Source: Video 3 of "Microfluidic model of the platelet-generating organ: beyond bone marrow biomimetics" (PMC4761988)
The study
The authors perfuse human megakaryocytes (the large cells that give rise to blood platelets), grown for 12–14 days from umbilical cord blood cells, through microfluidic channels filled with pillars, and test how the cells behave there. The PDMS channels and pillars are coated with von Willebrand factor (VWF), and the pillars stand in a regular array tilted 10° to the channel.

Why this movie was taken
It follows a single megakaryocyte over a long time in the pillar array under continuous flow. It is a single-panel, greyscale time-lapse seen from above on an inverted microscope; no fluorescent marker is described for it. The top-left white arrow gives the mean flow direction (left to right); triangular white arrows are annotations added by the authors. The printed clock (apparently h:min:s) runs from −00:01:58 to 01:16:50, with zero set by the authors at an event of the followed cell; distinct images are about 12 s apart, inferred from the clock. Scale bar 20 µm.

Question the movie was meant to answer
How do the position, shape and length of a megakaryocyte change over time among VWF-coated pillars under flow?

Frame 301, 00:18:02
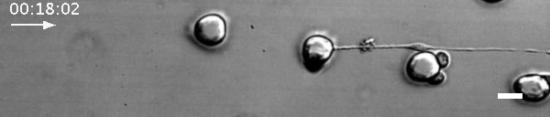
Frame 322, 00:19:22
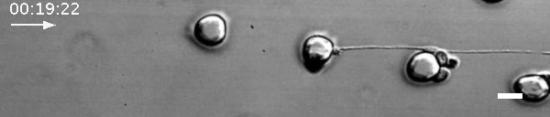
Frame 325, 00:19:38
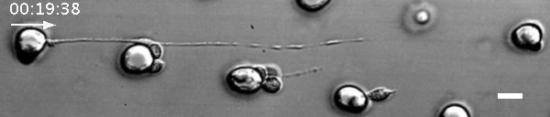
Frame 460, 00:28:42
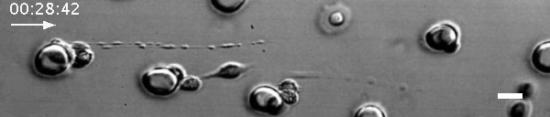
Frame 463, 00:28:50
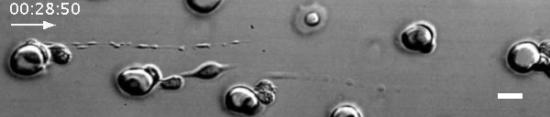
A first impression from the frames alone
The arm gains length and goes slack while held at both ends. Seen: the arm is nearly straight at 20:26, bowed and kinked at 22:50, and arched with a hook back to the second pillar at 24:58. The downstream tip advances over the same period, so length is not simply taken back from the distal thread. Known: proplatelets elongate in static culture by microtubule sliding. Inference: drag readily explains extension of a free, tensed thread but not slackening between two anchors. This may be the best place in the movie to see active elongation, or cytoplasm and membrane being fed from a body parked at the second pillar. The arm could instead be slipping through the second contact, or an out-of-plane length could be rotating into view.

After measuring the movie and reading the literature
Doubly held platelet-forming thread lengthens into a loop
In one filmed cell, a platelet-forming thread caught on two pillars grew longer and bowed into a loop while features on it drifted downstream; stretching by the flow is the likeliest cause, but the movie cannot separate it from growth by the cell itself.

What could not be tested comes first: there was no stopped flow, inhibitor, label or depth information, so the cause of the lengthening is inferred. The length gain rests on one arm of one cell.

A megakaryocyte drawn into a long thread by flow snagged on a second pillar while still tied to the first. The first reader saw the arm between them go slack and suggested active elongation or feed from the body parked at the second pillar.

The slackening is real. Arm length rose from about 76 to 111 µm while its ends stayed 73-77 µm apart. A trace with a single guide point, and a simple two-chord estimate, give the same result, ending near 115 µm. Most of the gain came in the last two minutes before the arm came off pillar 1; the earlier kink adds only 2-3.5 µm. The freed arm was roughly as long as the loop had been.

Small features on the arm show where length was going. All seven tracked moved downstream and none moved upstream. Their speeds, 20-39 µm/min at 55-80 px, can supply the gain of 24 µm/min. Feed from pillar 2 is therefore unlikely as the main source, although the hook's return limb was not tracked. Slip back through the second contact was seen, but at the wrong time or too small.

The inference that drag cannot slacken a doubly held thread does not hold: drag tenses the upstream part and compresses the downstream part, and a toy model loops under drag alone. The same model loops with uniform active growth, so shape does not decide. Several measurements weaken the drag reading. The automated speed profile showed no rise near pillar 1. One feature near pillar 1 outran those ahead of it. Downstream contrast did not rise steadily. The distal thread stretched little in the same flow. And an object sat at pillar 1 when the arm broke, so the rupture site says little about tension. I put drag at 60% and mainly active elongation at 20%.

Video 2 repeats the bowing and the movement of beads toward a snagged contact in one thread, but its first anchor is out of view and length gain could not be measured. Video 4 is too short.

The source paper plots this cell's total length, including growth between the second anchoring and release from the first pillar, and credits flow and microtubules together. What is left as new is the loop at fixed anchor distance and the direction of movement along one arm: a modest addition to known flow-driven proplatelet elongation.

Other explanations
1. Active elongation (microtubule sliding) as main source: about 20%; an added share cannot be excluded. For: established in static culture; the toy active model also loops; the automated profile does not show the stretch concentrated upstream. Against: individual tracks differ in speed along the arm, and uniform sliding would not predict the slowing near pillar 2 at frame 390. No inhibitor or stopped flow.
2. Feed from the body parked at pillar 2: about 10%. For: the bulge reaches pillar 2 and flattens at about 17:54-19:22. Against: 0 of 7 tracked features move away from pillar 2, and downstream flux can cover the gain. Feed into the untracked hook limb remains possible.
3. Slip back through the second contact: about 5%. For: distal marks did move upstream twice. Against: the first time arm length did not change; the second is at most about 8 µm against 35-42 µm; in 391-413 they move mainly downstream.
4. Out-of-plane length turning into view: about 5%. Against: released length agrees roughly with the loop. No z-stack.
5. Residual cytoplasm paid out at pillar 1: included in the best reading; not separable from stretch in the first 10-20 px.

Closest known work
Nearest opened paper: PMC4761988 (the source; text, Methods, Figs 2, 3 and S4). Same cell, total length while doubly anchored, same mixed explanation. Left as new: arm-only length at fixed chord, the loop, and downstream motion of 7 of 7 tracked features, in one arm. 
PMC6194603 (opened, passages only): cites dynein-dependent microtubule sliding as driver of proplatelet extension and mentions buckling in severed cytoplasts; no two-anchor flow geometry in those passages. 
PMC3667798 (not opened, abstract opening only): shear over VWF increases proplatelets. 
Patel 2005 and Bender 2015 seen only as citations. A modelling paper on flow-accelerated platelet biogenesis, recalled from memory, was not found. Nine searches returned no two-anchor slackening, which is limited to titles and abstracts in PubMed Central.

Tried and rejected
Drift, repeated frames or a stage move as the cause (the view jump at 323-325 precedes the window). Waypoint bias as the source of the gain (apex-only trace and two chords agree). Automatic retrace of the hook (took shortcuts, not used for total length). Automated speed profile as support (flat or falling, imperfect null; counted against). Dark clump at frames 325-379 as a material mark (faster than other features, leaves the thread). Loop shape as a discriminator (both toy models loop). Rupture site as evidence of tension (an object is at pillar 1 at that moment). Video 1 as an independent repeat (same cell). Video 2 as a repeat of the length gain (first anchor out of view).

